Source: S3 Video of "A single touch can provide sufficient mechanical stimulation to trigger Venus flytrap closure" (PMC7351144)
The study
The authors use a microrobotic force sensor to bend single sensory hairs of intact, living Venus flytraps (Dionaea muscipula) at controlled speed and amplitude, while measuring force and electrical signals, and compare the behaviour with a computer model.

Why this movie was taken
It shows one controlled deflection of one hair, meaning the probe advances and then returns along x (parallel to the midrib, perpendicular to the image). The exact speed is not given. Left: colour USB-microscope view of the trap interior, with a sensory hair, the force probe that pushes it and a metal lever touching the lobe. The levers mechanically restrain the lobes, and one serves as recording electrode; the reference electrode is in the soil. No fluorescent marker is used. Right: three plots against time (axis 0 to 12 s): probe position (µm), force (µN) and voltage (V). The movie is labelled 0.5 x, presumably half-speed playback. Scale bar 2 mm.

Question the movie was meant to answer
How do the force, the voltage and the trap respond, if at all, during one deflection of a sensory hair, and when?

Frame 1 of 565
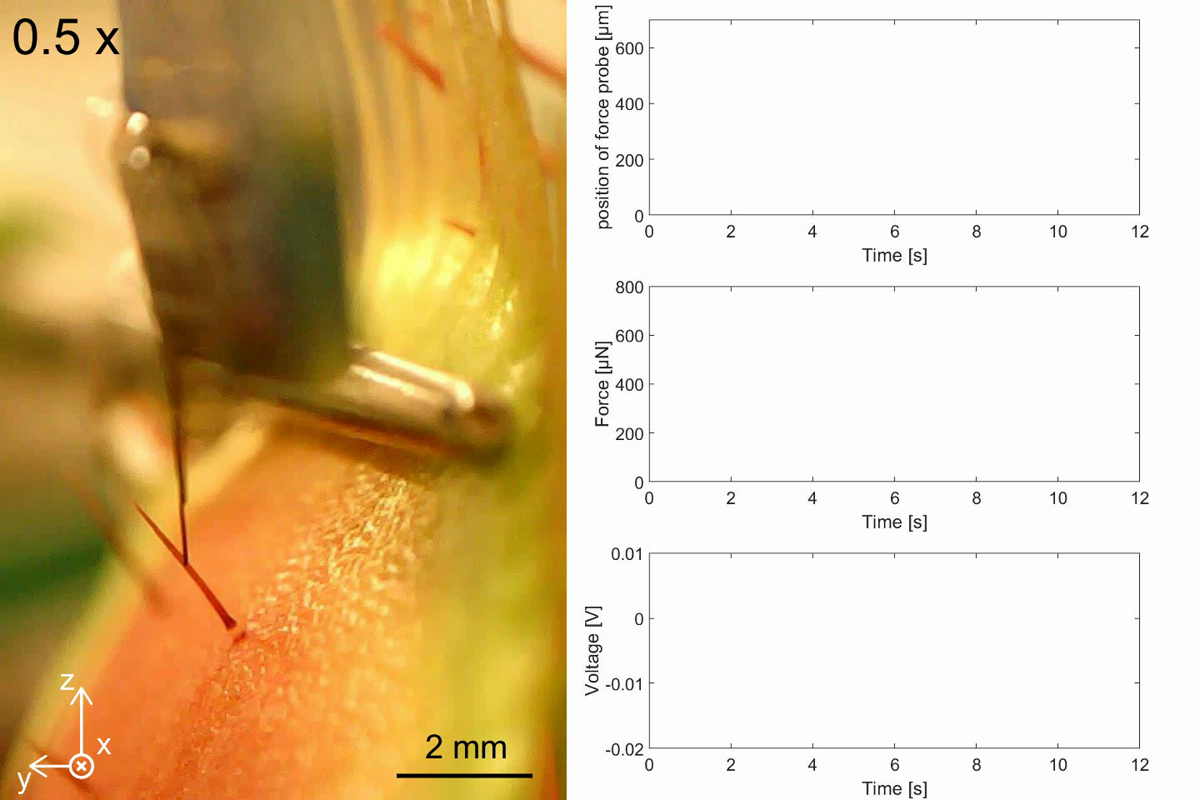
The trap is open and apparently at rest, with one sensory hair ready to be bent. The hair rises straight from the inner lobe surface, among what are probably digestive glands, seen as fine granular texture. Its stiff shaft acts as a lever. From other work, bending concentrates at a notch near the base, where it stretches large sensory cells. Mechanosensitive channels are thought to open there, producing a receptor potential that, above threshold, triggers an action potential, with calcium entry involved. The action potential spreads across the lobes, which in the classic account snap shut only after two action potentials within about 30 seconds; the first leaves a fading memory, probably raised cytosolic calcium.

The experiment will push the hair once along the midrib direction and ask whether and when that deflection becomes an electrical signal, and whether the trap responds. The probe tip crosses the shaft about midway, although contact cannot be confirmed because the push runs along the line of sight. The hair shows no obvious bend, and all three plots are still empty, so force and resting voltage are unknown. A metal lever presses against the lobe, so restraint could hide or limit any closing movement, while the electrode should still report excitation.

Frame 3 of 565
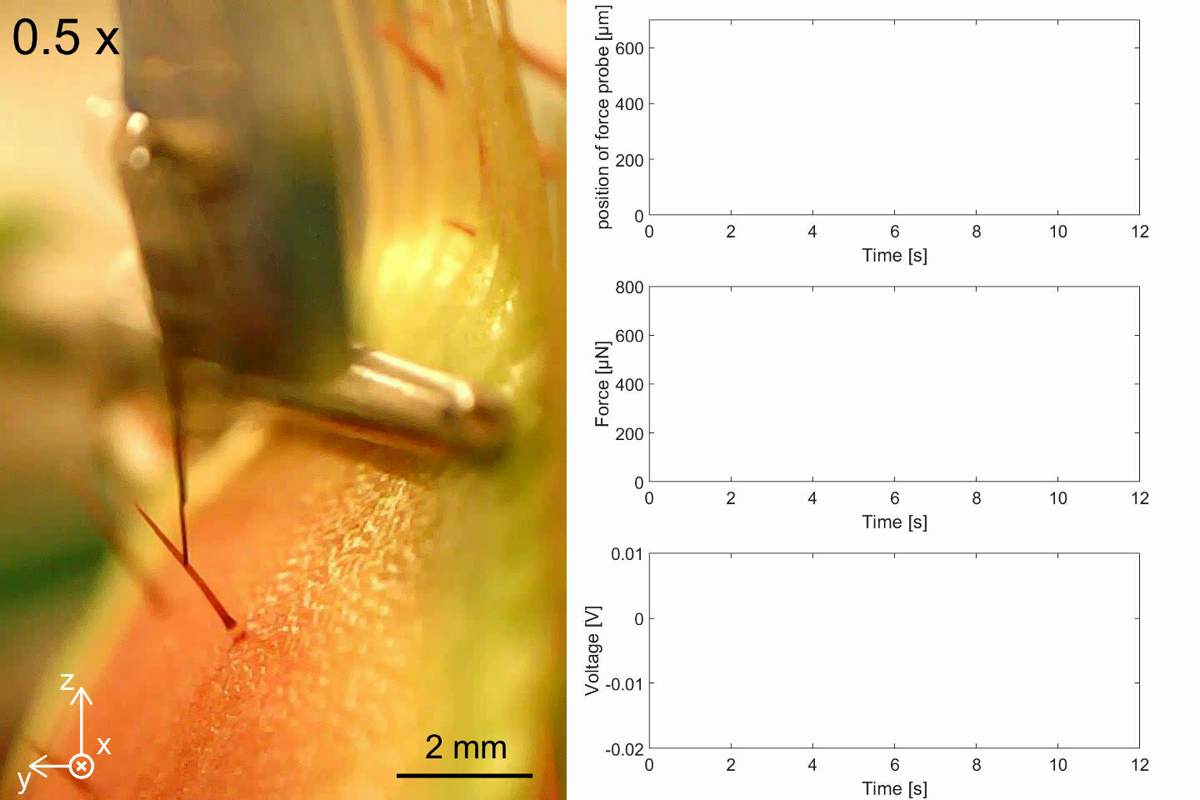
The trap still appears to be at rest, with the hair at the same angle to the lobe and no new bend at its base. The camera has probably not delivered a new picture yet, so this sameness is no test of the tissue: it adds nothing to the resting posture already seen. The three plots remain empty, so nothing yet says whether the sensory cells are loaded or electrically quiet.

The hair's base does show where a push should act: a pale, narrow break separates the dark shaft from a small dark foot on the lobe. This is probably the constriction where, from other work, the flexible sensory cells sit (PMC7795956). The stiff shaft above it should turn a push at mid-height into local strain there.

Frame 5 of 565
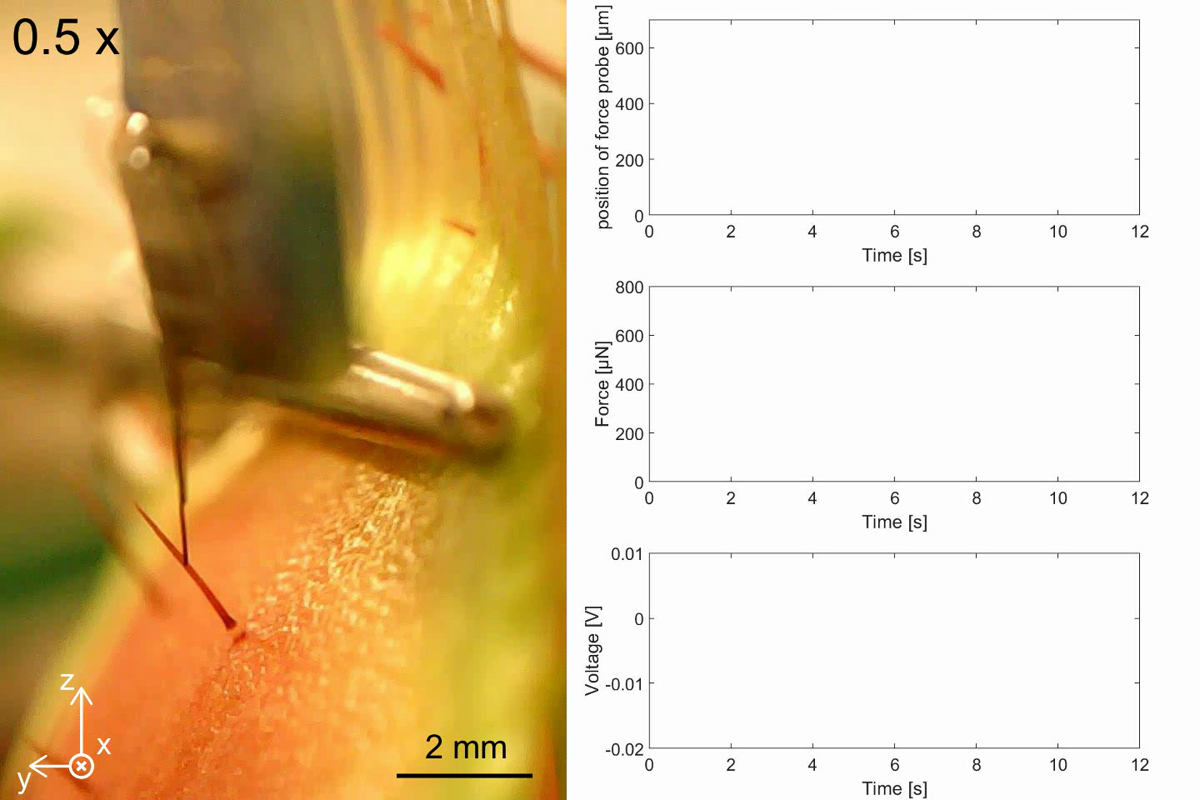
The trap shows nothing new: the hair, the pale break at its base and the lobe look the same, and all three plots are still blank. Whether the sensory cells are under load or the lobe is electrically active remains unknown.

The interval is also very short, about 0.05 s of real time, and the camera view has probably not refreshed within it. In other recordings, a flytrap action potential lasts around a second and even a fast closure takes a tenth of a second or more, so this sameness says nothing about excitability and cannot exclude a small, quick lobe movement.

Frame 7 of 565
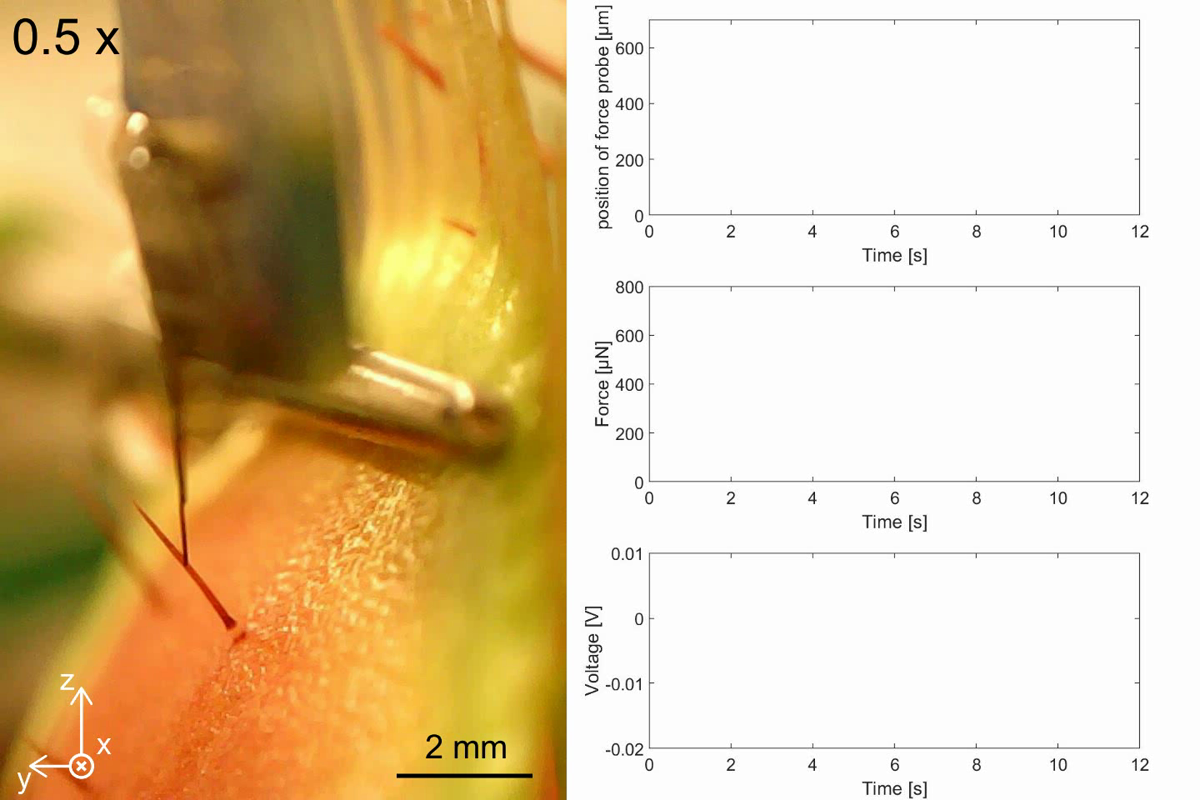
The trap remains in its open, resting posture: the hair has not tilted at its base, and the lobe has not shifted against the lever. The plots are still blank, so neither load on the sensory cells nor an electrical response can be judged yet.

Since the first frame, only about 0.15 s of real time has probably passed. This stillness fits what is known of the open trap, which holds its curved shape through turgor pressure and elastic stress in the lobe tissue without needing to move. It cannot separate an unstimulated hair from one just beginning to be loaded along the line of sight. The force trace will have to make that distinction, and the voltage trace will have to show whether any load excites the lobe.

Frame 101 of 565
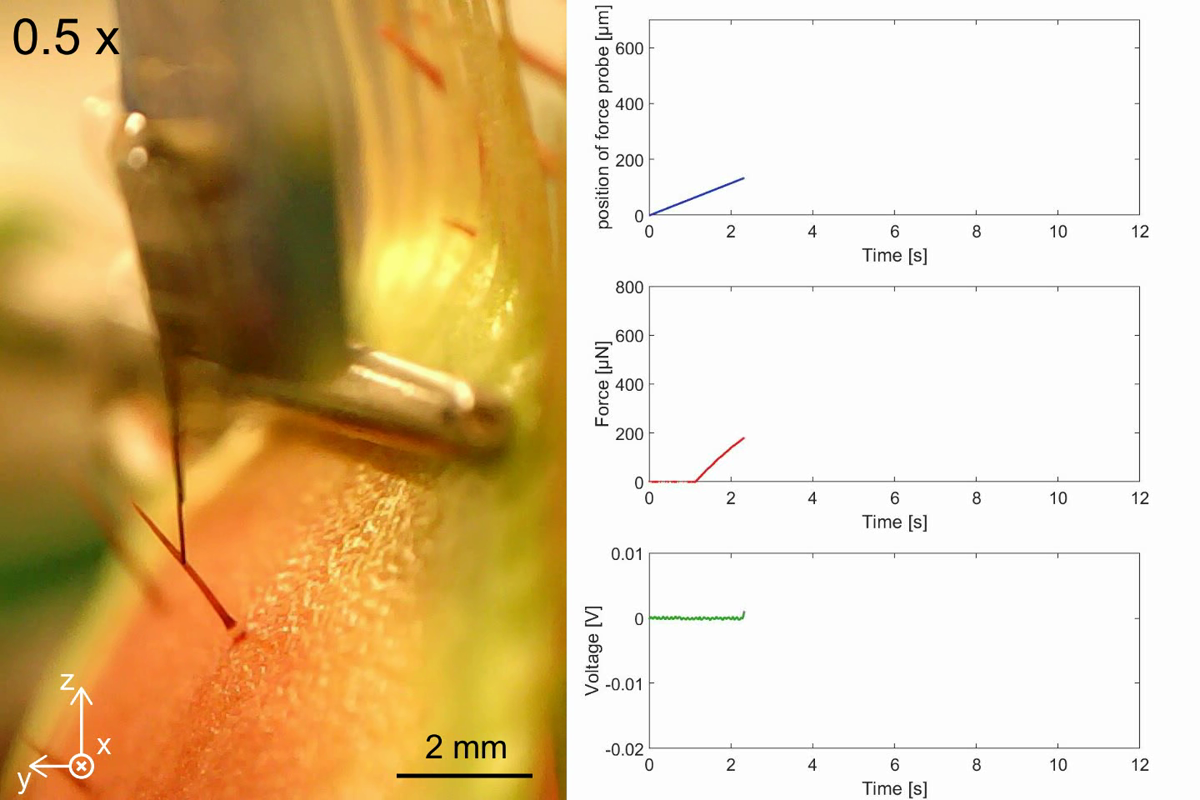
The hair's sensory base is now under load, and the lobe may just be starting to respond electrically. Force stays at zero until about 1.1 s and then climbs to about 180 µN by 2.3 s, while the probe advances steadily at almost 60 µm/s. The probe therefore first crossed a small gap, and has since pushed the hair about 65 µm, probably tilting it by only around 3° given contact roughly 1.2 mm above the base. The nearly straight force rise suggests a mostly elastic hinge, with bending presumably stretching the sensory cells.

Voltage stays flat through the first second or so of loading, then ticks up by about 1 mV, above the baseline noise, at the very end of the trace. This could be the first sign of an action potential, crossed while the hair is still being bent, but so brief a rise could also be an artefact. The restrained lobe shows no closing movement.

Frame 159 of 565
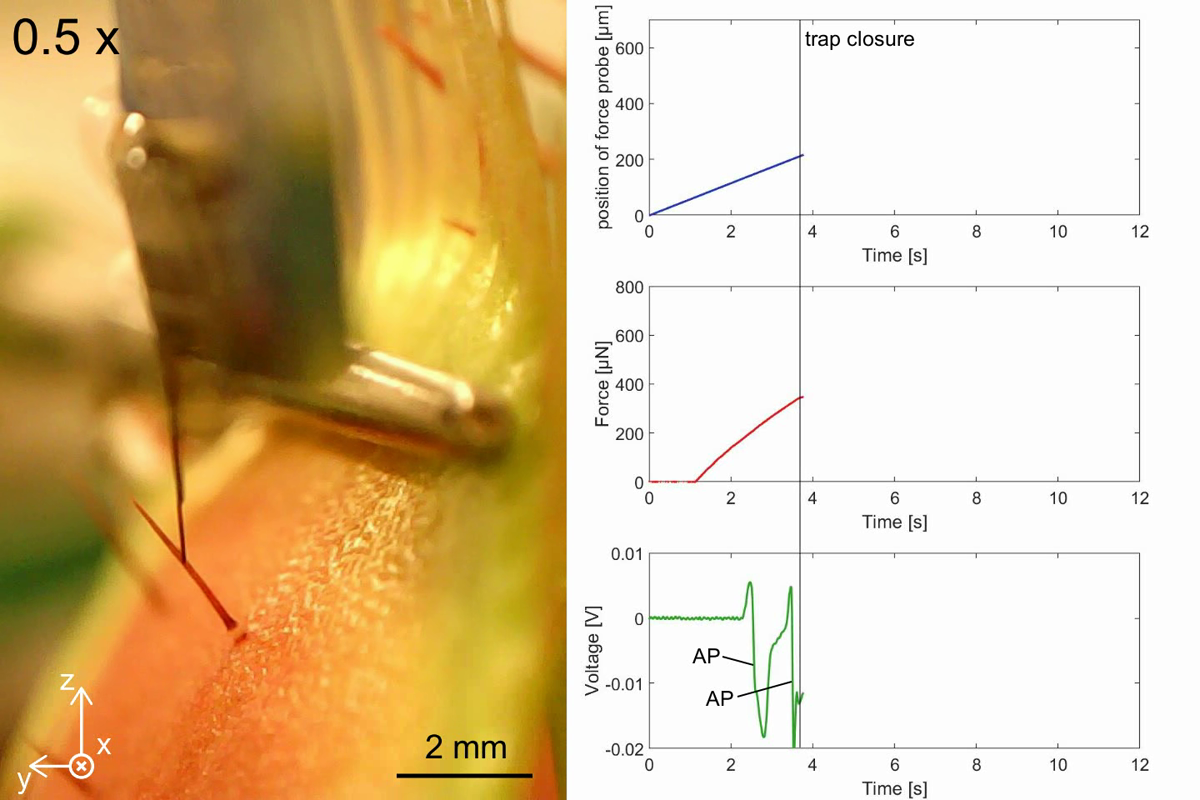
The single slow push has now fired two action potentials, and the restrained trap is just beginning to close while the hair is still being bent. The small upturn at 2.3 s was therefore a real onset: the first potential began about 65 µm after contact, near 180 µN, and swung from about +5 to −18 mV. The second peaked about 1 s after the first, near 320 µN, before voltage had fully recovered. Closure is marked at about 3.7 s, roughly 0.2 s later.

Two action potentials still precede closure, as in the classic account, but one touch supplied both. The growing deflection probably kept stretching the sensory cells, so their receptor potential re-excited the membrane once refractoriness faded; calcium from both spikes may then have summed.

The lobe itself has started to move: the hair's foot has shifted by about 0.02 mm and the lobe's far edge by about 0.04 mm, after holding still throughout loading. This first motion appears at about 3.5-3.6 s, slightly before the marker. Force pauses near 350 µN, perhaps because the lobe is carrying the hair. The second potential plunges off the scale within about 0.05 s as the lobe starts to move, so its depth and the wobble after it could include movement artefact.

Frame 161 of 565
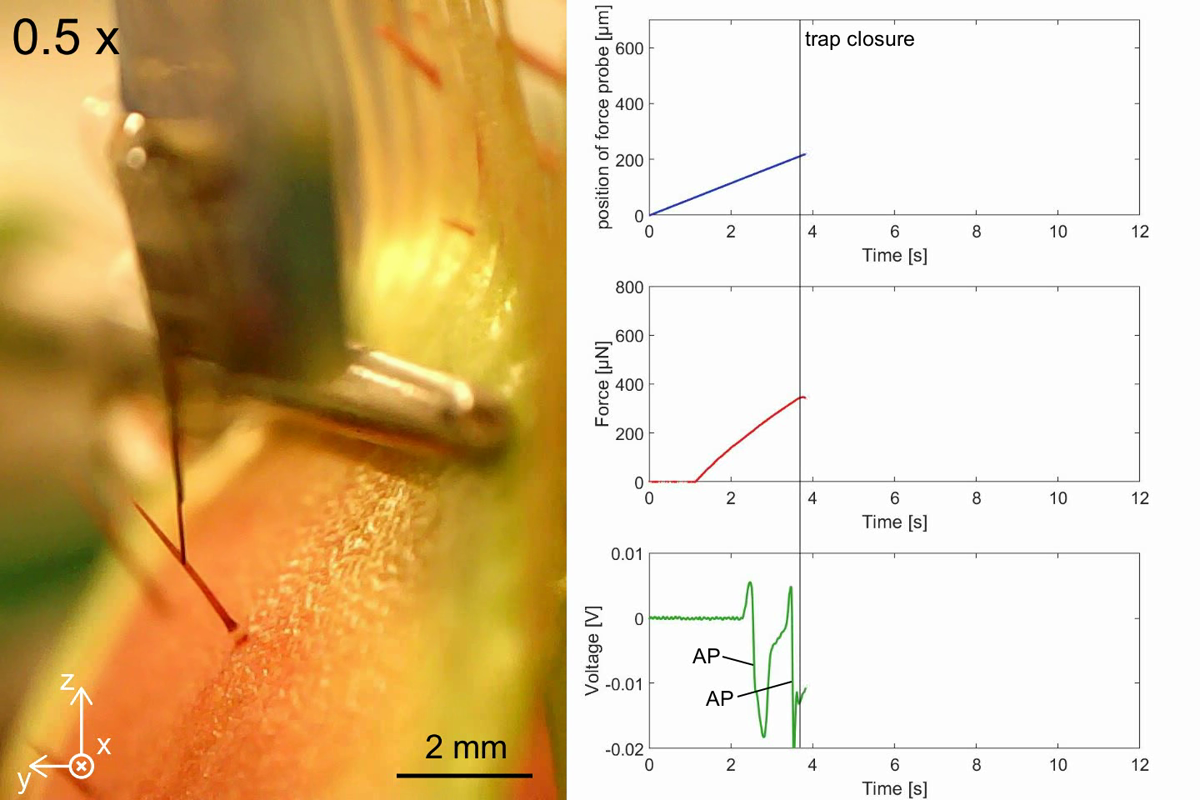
The trap is now in its fastest phase of closing, with the lobe visibly swinging under the restrained hair. In about an eighth of a second the hair's foot has moved some 0.03 mm and the lobe's far edge about 0.07 mm, toward the side that the inner, hair-bearing face looks to. The pale tissue on the opposite side of the lobe shifts the same way. The probe keeps advancing to about 215 µm, yet force stays near 345 µN, although the earlier slope would have added several µN over these roughly 0.05 s. The break in slope accompanies this motion, so the hair's base is probably moving or tilting with the lobe and relieving some of the load. Sudden softening of the hinge is possible, but would not explain that timing.

The lever is presumably holding back most of the elastic energy that would otherwise snap the lobe, since the whole swing is only a small fraction of the lobe's width.

Voltage climbs to about −12 mV, consistent with recovery after the second action potential, though lobe movement against the electrode could contribute. No third spike has appeared.

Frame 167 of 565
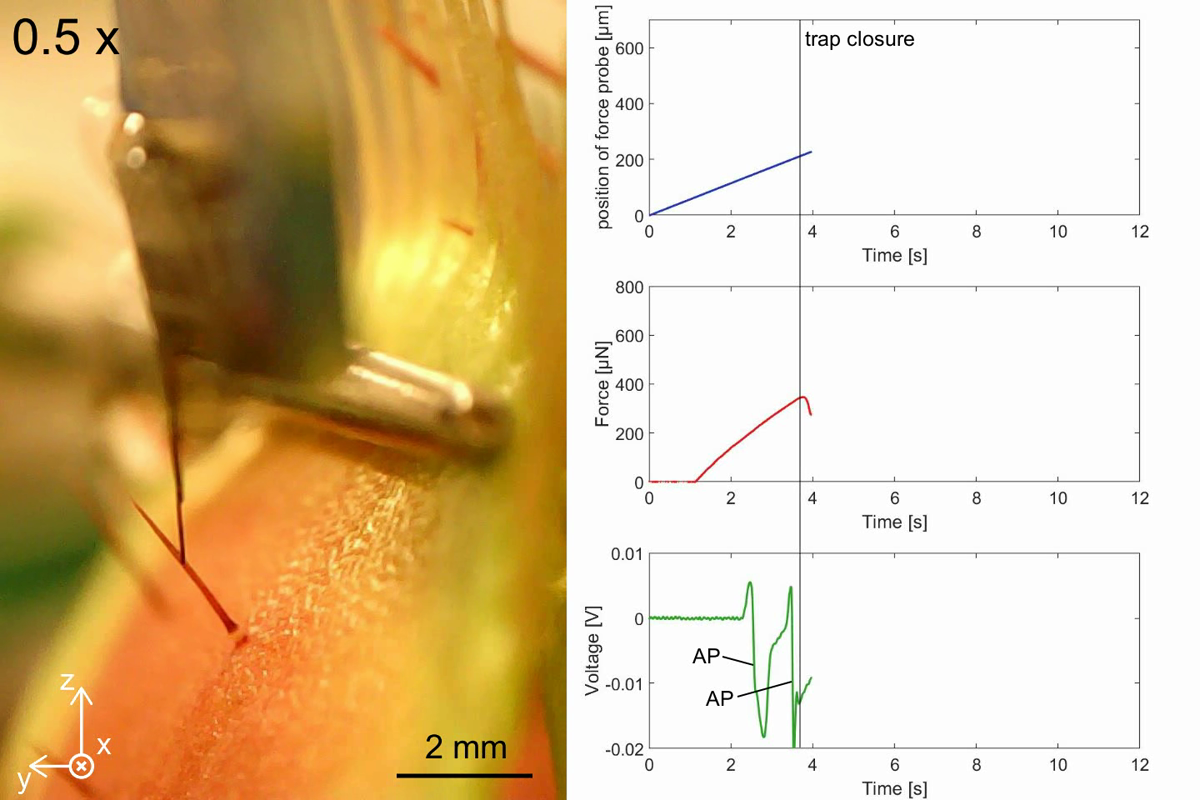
The trap's closing movement is now both visible and mechanically detectable: the lobe keeps swinging and is probably carrying the hair's base along with the push and unloading it. The hair's foot has moved a further 0.02 mm or so and the lobe's far edge about 0.09 mm, and the lever begins to be displaced with the tissue. Force peaks near 350 µN and falls, increasingly fast, to about 275 µN in roughly 0.15 s, although the probe still advances about 8 µm. At the earlier stiffness of about 2 µN/µm, this needs roughly 40 µm of relief at the contact point, several times faster than the probe moves. The part of the shift that lies along the push cannot be seen in this view, but the visible motion is of that order.

This strengthens the earlier reading of the force plateau as lobe motion. The hair slipping along the probe remains possible, but a smooth decline in step with lobe movement fits it less well.

Voltage recovers further, to about −10 mV, without a third spike. Closure thus appears to proceed after two action potentials, while unloading should reduce the stretch on the sensory cells.

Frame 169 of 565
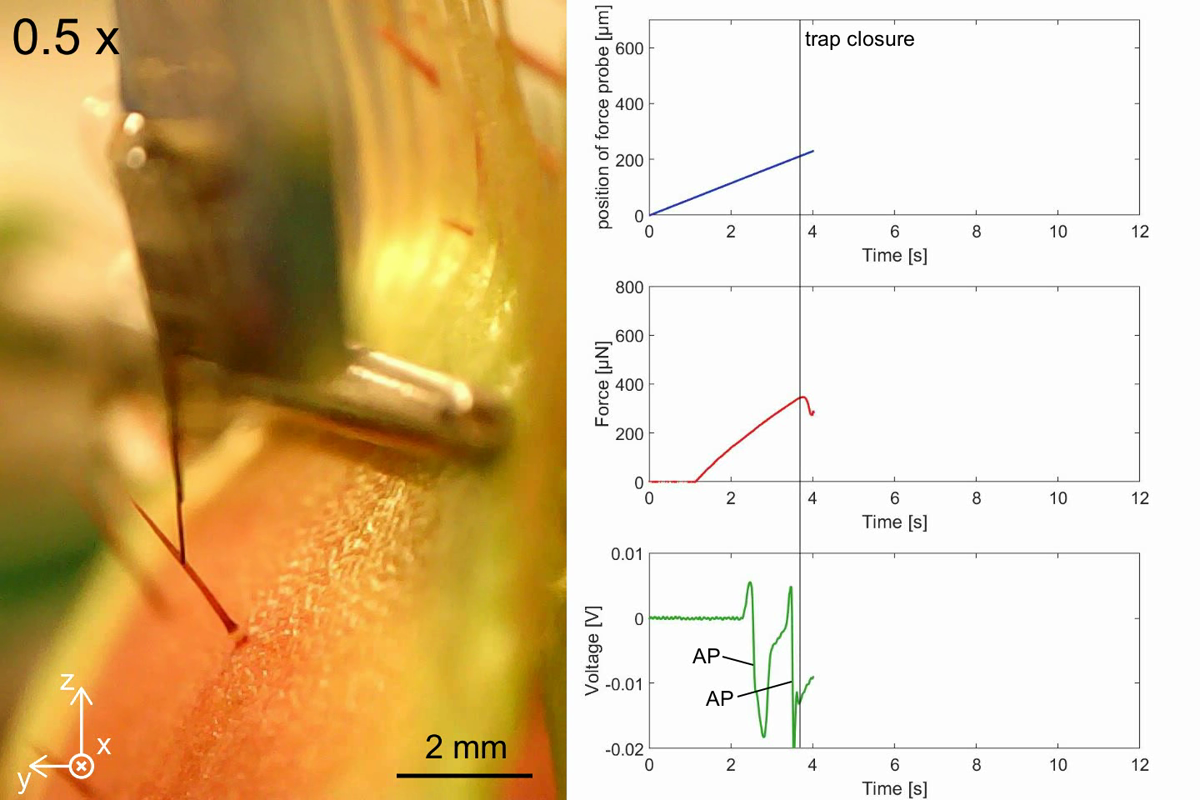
The unloading of the hair's base has paused, and the base is briefly loaded again. Force bottoms out near 270 µN and turns up to about 285-290 µN within roughly 0.05 s. The probe's advance of about 3 µm would add only some 6 µN at the earlier stiffness, so the lobe may have slowed or rebounded by a few micrometres, though that excess is close to reading error. The camera has not refreshed since the last view, so it cannot show whether the lobe paused. The hair still bears most of its peak load, so it has neither slipped off the probe nor lost its elastic hinge. A small partial slip remains possible.

Voltage holds near −9 mV, less recovered than at a similar time after the first action potential. Slower repolarisation or a shifted electrode contact could explain this. The sensory cells are presumably being stretched slightly further again, but no third spike appears.

